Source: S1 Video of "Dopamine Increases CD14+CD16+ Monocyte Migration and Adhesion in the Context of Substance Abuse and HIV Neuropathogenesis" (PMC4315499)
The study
The authors ask whether dopamine, which drug abuse raises in the brain, acts directly on human CD14+CD16+ monocytes, cells involved in HIV-associated brain disease. CD14+ monocytes from donor blood are cultured without adhering for three days with M-CSF to enrich for mature CD14+CD16+ cells ("Day 3 monocytes"), then tested for dopamine receptors, motility and adhesion.

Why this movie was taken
It is the untreated control of a live imaging experiment; a companion movie shows cells given 1 µM dopamine. Day 3 monocytes suspended in media were placed in a 35 mm tissue culture dish, diluent was added immediately, and the dish surface was imaged on a Zeiss Observer microscope at 37°C. No fluorescent marker is described for this experiment; images are greyscale, with brightness raised equally in both movies. Single panel. The caption gives one image every 15 s for 1 hour, but the file has 121 frames, so the real time per frame is uncertain. No clock or scale bar.

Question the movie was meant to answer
Without dopamine, how do the number, position, shape and movement of monocytes at the dish surface behave over time?

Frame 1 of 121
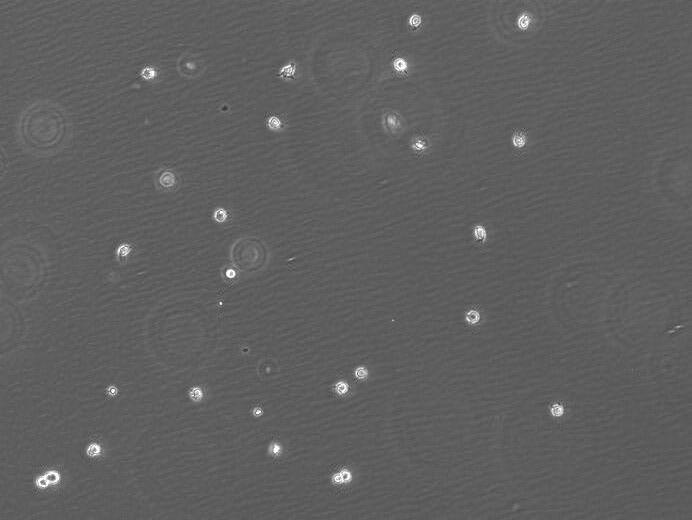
These are primary human monocytes matured for three days with M-CSF, without being allowed to attach, so that many should carry both CD14 and CD16, the subset associated with HIV entry into the brain. In blood, monocytes travel rounded, then grip a surface through integrins and use actin polymerisation to spread and crawl; an untreated plastic dish with medium proteins offers a crude version of that step. This control, given diluent only, asks how far settling, attachment and movement proceed without added dopamine, the baseline for judging any direct effect of the transmitter.

The population is caught in transition from suspension to surface. Roughly two dozen cells already lie at the focal plane, scattered singly apart from two touching pairs, while others throw broad, faint diffraction rings because they are probably still above the dish and sinking. Most landed cells are compact and round, as expected before adhesion has organised the cytoskeleton. A few have slightly irregular or angular outlines, notably one with short pointed projections, which may be early protrusions. With no label, neither CD16 status nor integrin engagement can be read, and a single frame cannot separate firmly attached cells from those merely resting on the plastic.

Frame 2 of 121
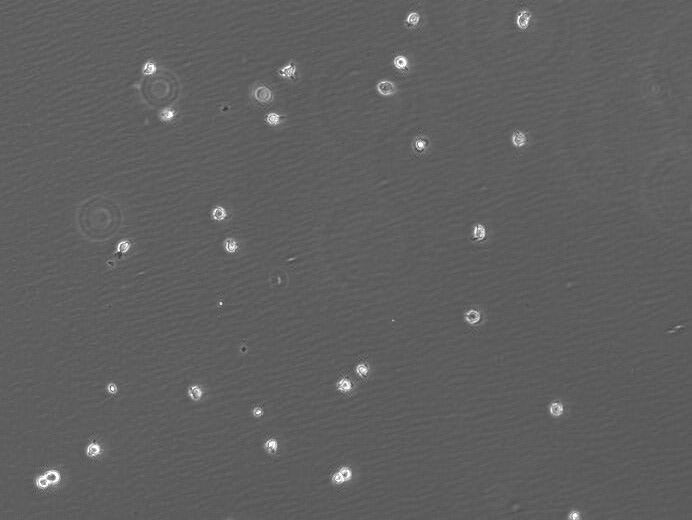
Gravity is still delivering monocytes to the dish. Fewer broad diffraction rings remain, and several cells near the focal plane are newly sharp, including a large oval one in the upper middle that is probably the blurred cell seen nearby before. The unsettled cells appear to have shifted by two or more cell diameters, mostly in the same direction. That is too far and too uniform for crawling over one short interval, so residual flow in the medium probably carries them, although exact matches between frames are uncertain.

Most landed cells, including both touching pairs, hold their places or shift by only a fraction of a diameter while specks on the plastic stay fixed, so contact with the surface already resists the flow. The angular cell keeps its projections but rearranges them, and a round neighbour now shows a short process on one side. These suggest early actin-driven probing without dopamine, but no cell has clearly spread or begun to migrate.

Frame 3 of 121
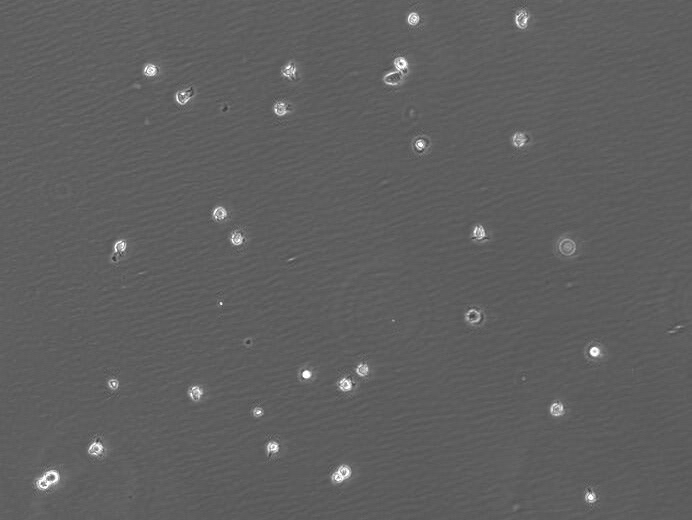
The medium is still carrying weakly attached monocytes, while several cells begin to change shape on the plastic. Five landed cells shift toward the upper right, by under half a diameter to more than one, and a dark speck drifts the same way. That shared direction points to flow rather than individual crawling, and the varied distances probably reflect how firmly each cell grips. Most others, including both original pairs, hold still.

Actin-driven protrusion is the likely cause of the new outlines. One displaced cell near the upper left now has a dark, thin extension on its leading side, and a stationary cell right of centre has gained a broad, foot-like base, probably early spreading. The large oval cell has lengthened and now touches a round neighbour; drift could have brought them together, so this need not be attraction. The broad rings seen earlier are gone, but a fresh ring and two bright, nearly focused cells show that cells are still arriving.

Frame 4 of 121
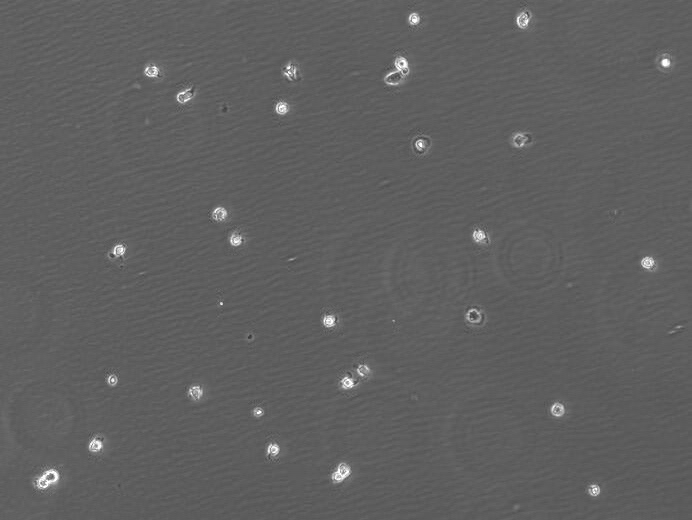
More arrivals are sinking onto the plastic while cells already there test it with protrusions that do not yet last. The two bright, nearly focused cells have left their places, and two sharp cells now sit several diameters away, toward the upper right. The ringed cell has gone too, and a bright one has appeared near the upper right corner. These are probably the same cells, carried by flow as they sank, with the highest drifting farthest. New faint, broad rings show that more cells remain above.

Landed cells mostly hold position but remodel their edges, probably through turnover of actin. The cell right of centre has lost its foot-like base and is rounder, so I was too quick to suggest spreading. A cell in the upper left group has also rounded up, while its leftmost neighbour has gained a pointed end and another cell to the right a broad lobe. Without dopamine, the cells probe actively, but none is clearly migrating.

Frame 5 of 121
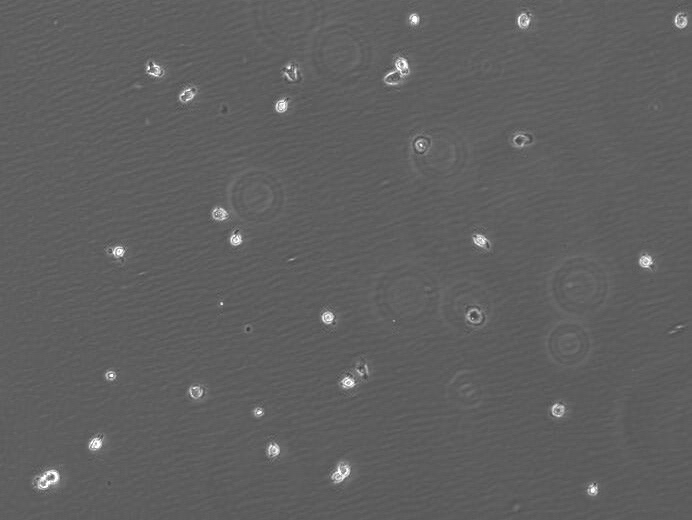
Monocytes are still raining onto the dish, and some of those already down are changing shape in ways flow does not easily explain. The bright, nearly focused cell at the upper right has gone, and a sharp one now lies a few diameters away near the corner, probably the same cell landed. Several new ring patterns show that more cells are still above the plastic.

The cell right of centre, which had rounded up, is now a spindle, shifted slightly toward the lower right, across the earlier drift. That suggests actin-driven elongation with some grip, though one step is not migration. Its neighbour to the right has short spikes, and the cell with the broad lobe now has a smoother, darker, apparently thinner body. One of the close pair below centre has also lost its bright rim, as flattening cells do in phase-type contrast. Early spreading is plausible without dopamine, but must persist to count.

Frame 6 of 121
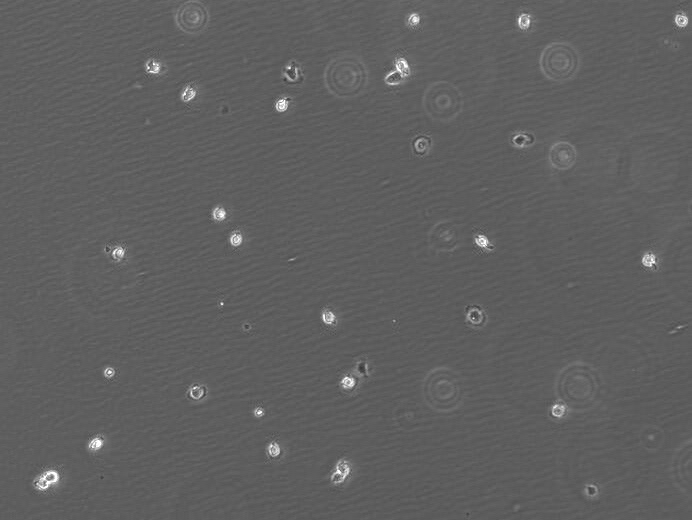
The spindle-shaped monocyte right of centre is carrying its polarisation further. Its body has rounded and barely shifted, but a thin, dark lobe now reaches out at the lower right, the end toward which it was already pointing. A protrusion that grows the same way over successive frames is probably a lamella pushed out by actin, with the thicker cell body yet to follow. This is the best sign so far of organised spreading without dopamine, though not yet migration.

Other cells also keep remodelling. The dark member of the close pair below centre stays dark, which supports flattening, while a small, bright cell near the lower right has turned dark, by thinning or a slight change in focus. The far-right cell has shifted by a fraction of its diameter and kept a short projection.

No cell has clearly landed. Fresh, mostly tighter rings cannot be matched to earlier ones, so suspended monocytes are still sinking and drifting while attached neighbours largely hold their places.

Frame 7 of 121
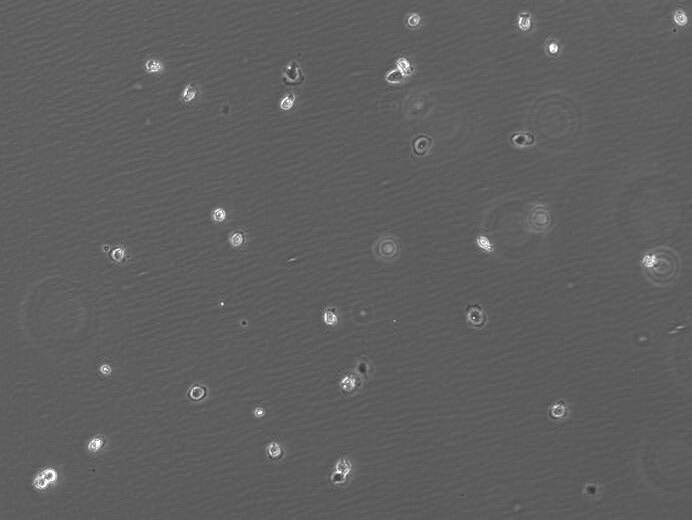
A monocyte beside the dark angular cell, upper left of centre, shows the clearest sign yet of active movement. Its body lengthens and shifts a few tenths of a diameter toward the side where it had a short process. Small loose cells and dark specks meanwhile drift up and to the left, a change from the earlier current, so simple carriage by flow is a poor explanation. It is more likely that actin pushed out the process and the body was drawn after it, though one step does not establish migration.

Right of centre, the spindle cell no longer shows its dark lobe. A bright, tapered body now extends into that space, consistent with the body filling the lamella, but partial retraction or thickening could look similar. The angular cell looks broader and rounder at its base, possibly spreading.

One sharp, bright cell has appeared at the upper right, probably the ringed cell just below it reaching the dish. Other rings show that settling continues without dopamine.

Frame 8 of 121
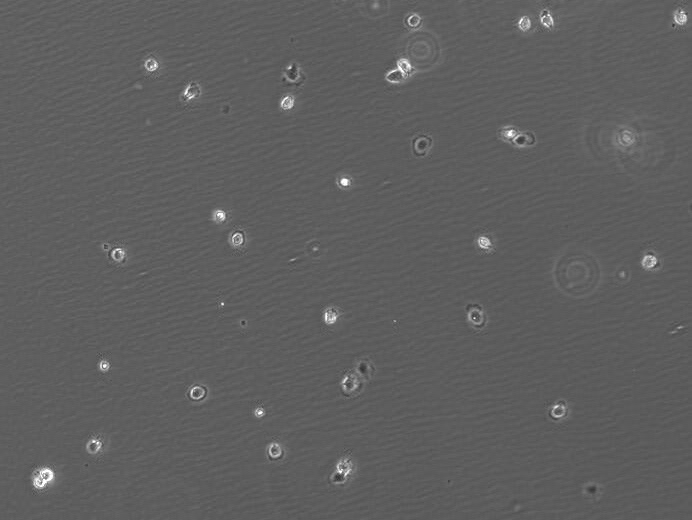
Two more monocytes have reached the plastic, and flow chose where. The two ringed cells near the centre and right of centre are gone, and sharp, bright cells lie several diameters up and to the left, one touching the dark elongated cell. The remaining rings and small specks made similar shifts, so this new contact needs no attraction between cells. The cell that landed last time at the upper right has also moved over a diameter, mostly upward, beside a neighbour that barely moved. It was probably only resting on the plastic.

Among the holding cells, the larger member of the close pair below centre is broader and less bright, consistent with flattening. The far-right cell has dark, thin margins around a rounder body, possibly lamellae. The spindle cell's bright taper has shortened, leaving a faint fringe, which favours partial retraction. The mover beside the angular cell has rounded up and stopped, weakening my case for migration. Without dopamine, probing continues, but sustained travel has not begun.

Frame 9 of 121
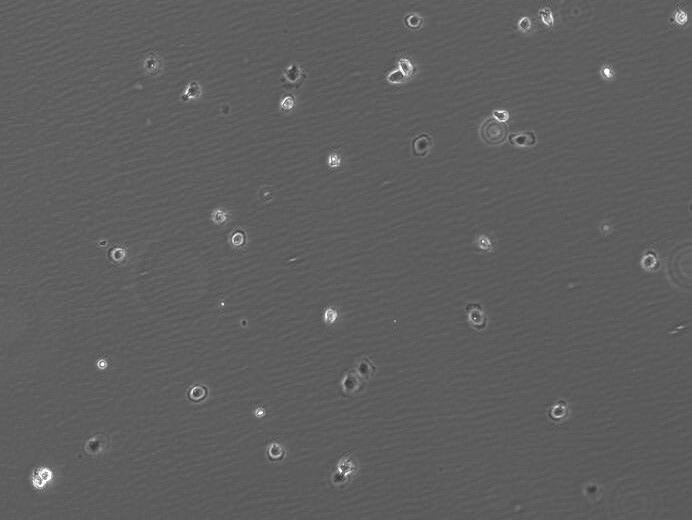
Several anchored monocytes are flattening onto the plastic, the strongest hint so far that spreading begins without dopamine. Two widely separated cells, at the upper left and lower left, hold their places but lose their bright rims, becoming darker with broad, faint margins. Their neighbours stay sharp, so a general focus change is unlikely. Actin-driven lamellae gripping the plastic are the probable cause. The far-right cell has also darkened in its centre, and the larger member of the close pair below centre keeps dimming, extending its earlier trend.

The bright cell touching the dark elongated one has come away by about a diameter, upward and left with the current, so that contact was not firmly adhesive. The elongated cell stayed and now shows a dark, pointed end there, either newly extended or simply uncovered. The other recent arrival also slid. A sharp cell at the upper right is probably the ringed one from below it, newly settled, while fresh rings show more arriving.

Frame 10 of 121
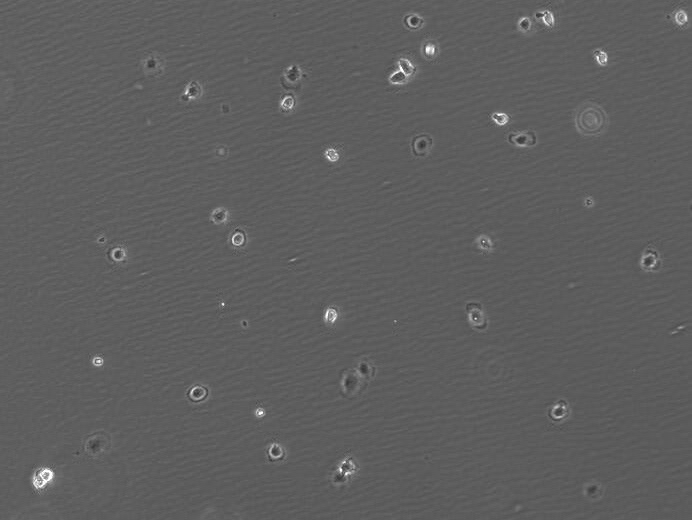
Flow has lost its hold on one recent arrival, while other monocytes continue to flatten. The bright cell that pulled away from the dark elongated one no longer drifts up and to the left. It has shifted slightly the opposite way and become pear-shaped, so it has probably formed its first useful grip, perhaps through integrins. The newest arrival at the upper right still slid about a diameter. The ringed cell between the first two is gone, and a bright, nearly focused one lies further along the current, probably the same cell sinking. Cells near the plastic move less than those above, as expected where fluid slows beside a surface.

The dim cells at the upper and lower left stay dim, the latter with a broader margin, which supports spreading. A cell left of centre has lost its bright rim, and the far-right cell is darker and wider. Without dopamine, flattening is now persisting in several scattered cells, but none is clearly migrating.

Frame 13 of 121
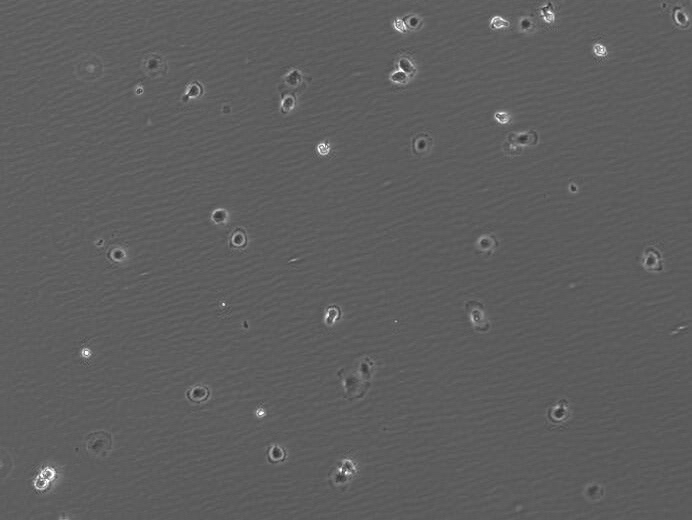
Spreading is now outpacing arrival: many anchored monocytes are flattening further, with no dopamine added. The larger member of the close pair below centre shows it best, staying in place while its thin, ragged margin widens and pushes a pointed edge away from its partner, probably a lamella driven by actin polymerisation. Several scattered cells, including those just left and right of centre, have darker interiors and weaker bright rims. Recent arrivals remain bright, so a general focus change is unlikely.

Two more cells have landed. The nearly focused one now rests against a round cell at the top, and the ringed one sank, slid a few diameters, then almost stopped and changed shape, suggesting quick gripping. The pear-shaped cell has held against the current, supporting its earlier arrest, and the arrival at the upper right has slowed. A small, bright cell toward the lower left still creeps steadily with the flow, as do specks, so this is probably not migration. Other suspended cells are swept across without landing.

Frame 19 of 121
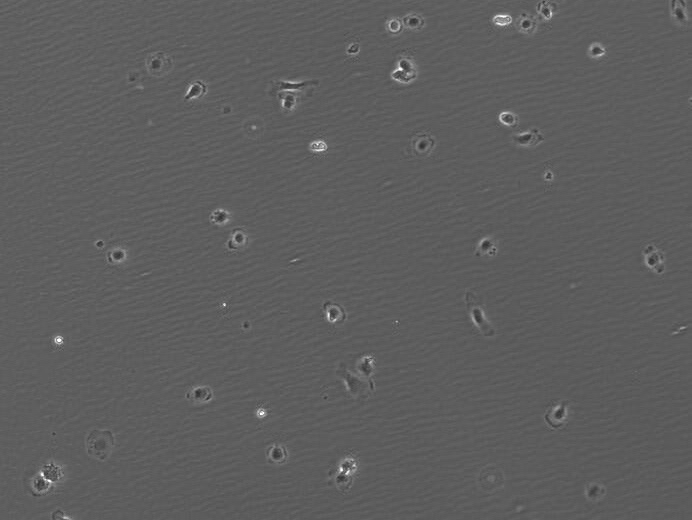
Attached monocytes are moving from simple flattening to polarised spreading, all without dopamine. The angular cell, upper left of centre, widened gradually and then drew out sideways into a flat bar roughly two cell diameters across, above the neighbour it touches. The cell right of centre stretched into a long spindle with a thin, dark lamella at each end. Both stayed nearly in place, so actin is probably pushing outward at opposed ends, with integrins holding both. A cell pulled equally two ways spreads without travelling.

The recent arrivals are following. Several at the top and upper right have lost their glare and become oval or pointed. In the bright pair at the lower left, one cell flattened within an interval or two and put out knobbly processes all round, a fast first spread before polarity is set.

Few rings remain, so arrival has nearly ended, though one small cell landed near the top and slowed. The small bright cell toward the lower left still glides at a steady pace, ungripped, which shows the current persists.

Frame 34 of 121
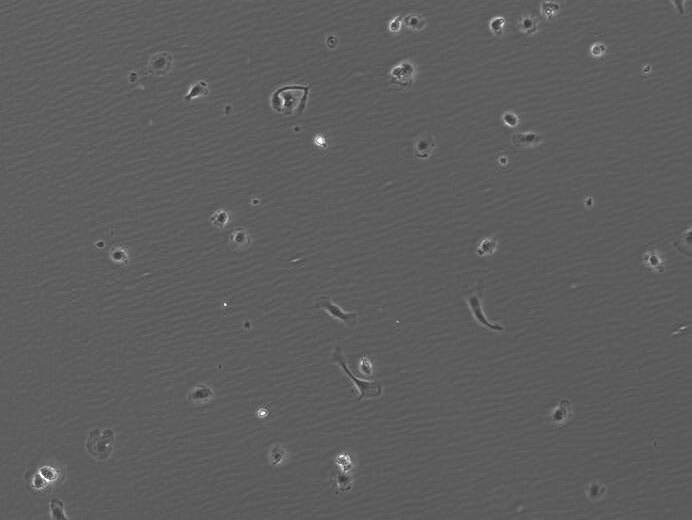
Several anchored monocytes have gone from being flat to being clearly elongated, still without dopamine, yet most stretch more than they travel. The larger member of the close pair below centre changes most: its ragged sheet draws out into a narrow stalk with a broad fan at the far end, probably an actin-driven lamella opposite a tail held by adhesions. The cell left of centre becomes a spindle by mid-interval and then holds, and the long spindle to its right bends and darkens. The bar-shaped cell curves around its neighbour into an arch, though the neighbour's own spreading could contribute to that outline.

A flattened cell at the upper right corner draws its body out of view behind a leading edge and leaves only a tapering tail, probably by crawling, although the current runs roughly the same way. Other cells push in from the right and lower edges.

Spreading is also reversible: the knobbly cell at the lower left is smooth and bright again, so its rapid first spread did not lead to polarity. The gliding cell has left with the current, while two small bodies have stopped.

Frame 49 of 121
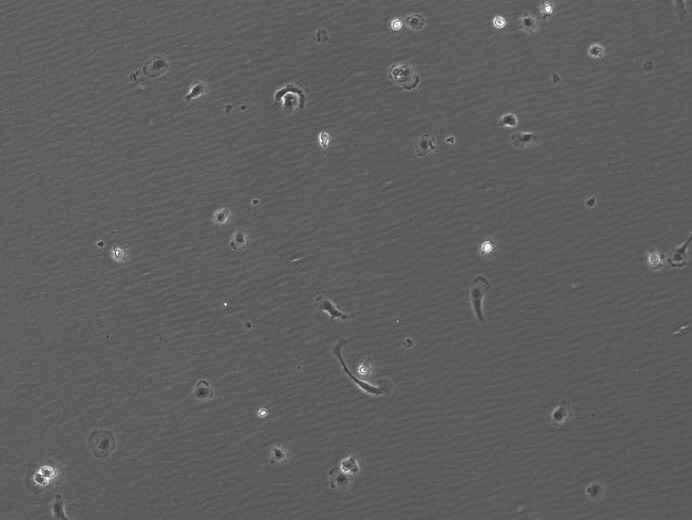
Monocyte polarity is still unsettled: some cells are acquiring a front and a rear while others retreat from the plastic, all without dopamine. The spindle right of centre steadily withdraws its long lower tail and broadens a thin lamella at its upper end, while its dense body slides about two-thirds of a rounded cell's diameter toward that lamella. Its balanced pull has probably broken, with adhesions releasing behind, so this is slow forward travel, though still short. A cell from the right edge gives further evidence of crawling. Its broad end pushes inward until it meets a neighbour, with a narrow tail behind, somewhat across the current, though part of it began out of view.

The large member of the close pair does the opposite: its fan collapses and it stretches into a bow, so that fan was not a lasting front. The cell above the spindle and several near the top round up brightly, probably losing adhesion. Two widely separated small bodies glide almost identical distances up and left, so current carries them.

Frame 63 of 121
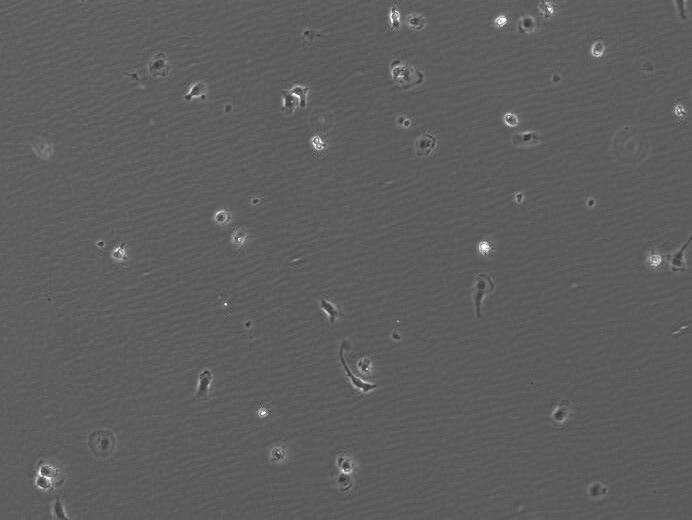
Front-rear polarity persists in a few monocytes, but without dopamine it yields only slow, short travel. The polarised cell right of centre keeps a broad lamella at its upper end and thins its tail, and its body moves forward by a further half a cell diameter or so. The leading edge stops first, and the body has nearly stopped behind it by the end. Its front probably renews actin without enough traction, or its tail still grips. The crawler at the right edge has likewise stalled beside its neighbour, so I would not call its earlier push sustained migration.

Remodelling elsewhere is quicker. The round, flat cell at the lower left becomes elongated within the first third of the interval and shifts upward by a fraction of its length. The arch breaks its wrap around its neighbour, the bow pulls in its lower right end, and the spindle left of centre shortens late. Releasing adhesions with actomyosin contraction could explain these retractions.

A small body meets a flattened cell, slips along its edge and leaves with the current, uncaptured. A bright cell has entered at the right, and faint broad rings show others above, so I called the end of arrival too early.

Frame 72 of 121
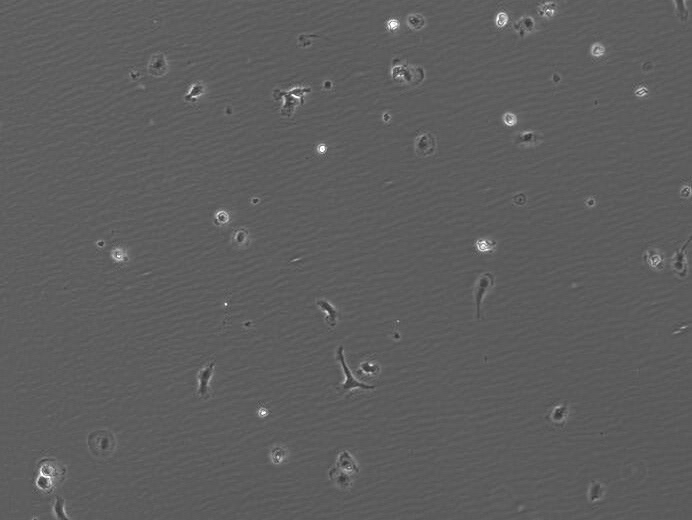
Monocytes without dopamine are still redirecting their protrusions rather than settling on one front. The bow-shaped cell below centre shows this best: early in the interval it pushes out a third corner on its outer side, then its two long arms straighten, making a three-cornered body that pulls clear of its neighbour. Actin probably built the new corner, with tension between adhesions straightening the arms, so the cell reshapes but barely travels. The former arch opens into a ragged bar with new knobs at one end, while the polarised cell right of centre stays stalled.

Attachment also runs both ways. The bright cells beside the right-edge crawler and above the polarised cell broaden, probably early spreading, but one left of the upper centre quickly becomes a small, bright ball, suggesting contraction and lost contact.

The bright cell that entered at the right glides steadily up and left, parallel to a faster small body, so current probably carries it despite its changing outline.

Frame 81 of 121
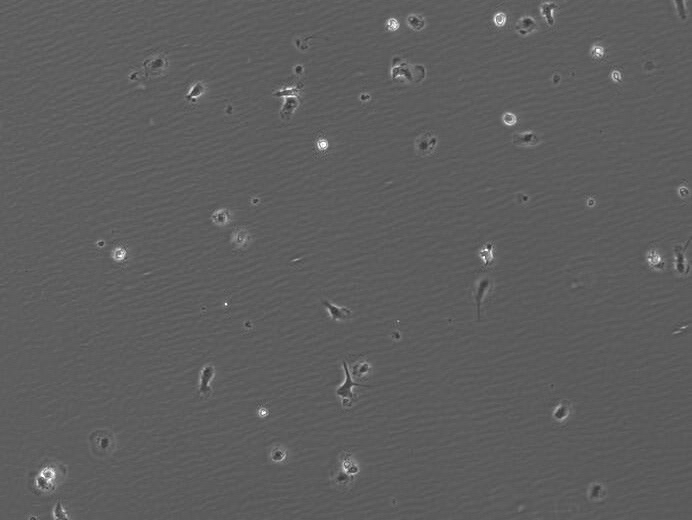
Several monocytes are cycling between contraction and renewed spreading, still without dopamine. The cell above the stalled polarised one shows a whole cycle. It pulls in to a bright ball by mid-interval, then puts out knobs and lengthens toward that neighbour, so the early spreading I inferred last time did not last. Actomyosin contraction, then fresh actin protrusion, would explain this sequence. The polarised cell itself loses its broad lamella, becoming slender without moving, so its front is no longer maintained.

The three-cornered cell retracts its long upper arm while its body shifts just over half a rounded cell's diameter downward behind a new lower lobe. Withdrawal at one end with growth at the other is a real, short step, across the current. Its partner rounds up, then spreads raggedly back toward it, partly undoing their separation.

Others gain ground: a bright cell near the top flattens and elongates, and one left of centre loses its glare. The bright glider still tracks the small bodies up and left, so it remains poorly attached.

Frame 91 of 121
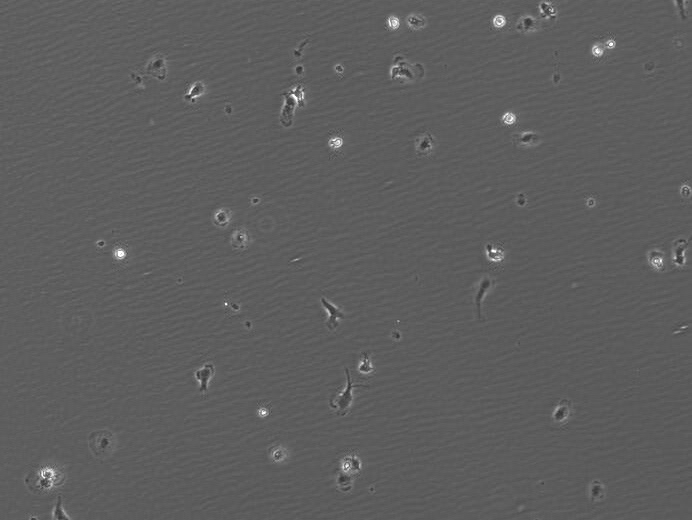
Monocytes without dopamine are turning and probing rather than following a lasting direction. The right-edge crawler gives the clearest turn: a broad lamella grows at its upper end, where only a thin tail had been, and its body begins to follow. The small bright ball left of the upper centre changes outline from mid-interval and shifts about one cell diameter away from the drift of nearby loose bodies. Passive carriage explains that poorly, so this is probably weakly adhesive amoeboid movement. Looking rounded therefore need not mean inactive.

The bar-shaped former arch collapses early, drawing its outer arm into a knobbly mass along its neighbour's flank, probably by actomyosin contraction. The cell above the stalled polarised one swings sideways, so its earlier extension toward that neighbour was not the start of directed approach. The three-cornered cell tightens, then spreads a fresh lower lobe, its body moving farther down while thin arms trail, but its partner has rounded again. The spindle left of centre loses one end and grows another.

Flow still moves others: a small bright glider meets a round cell at the upper right and slips around it. New broad rings mark late arrivals.

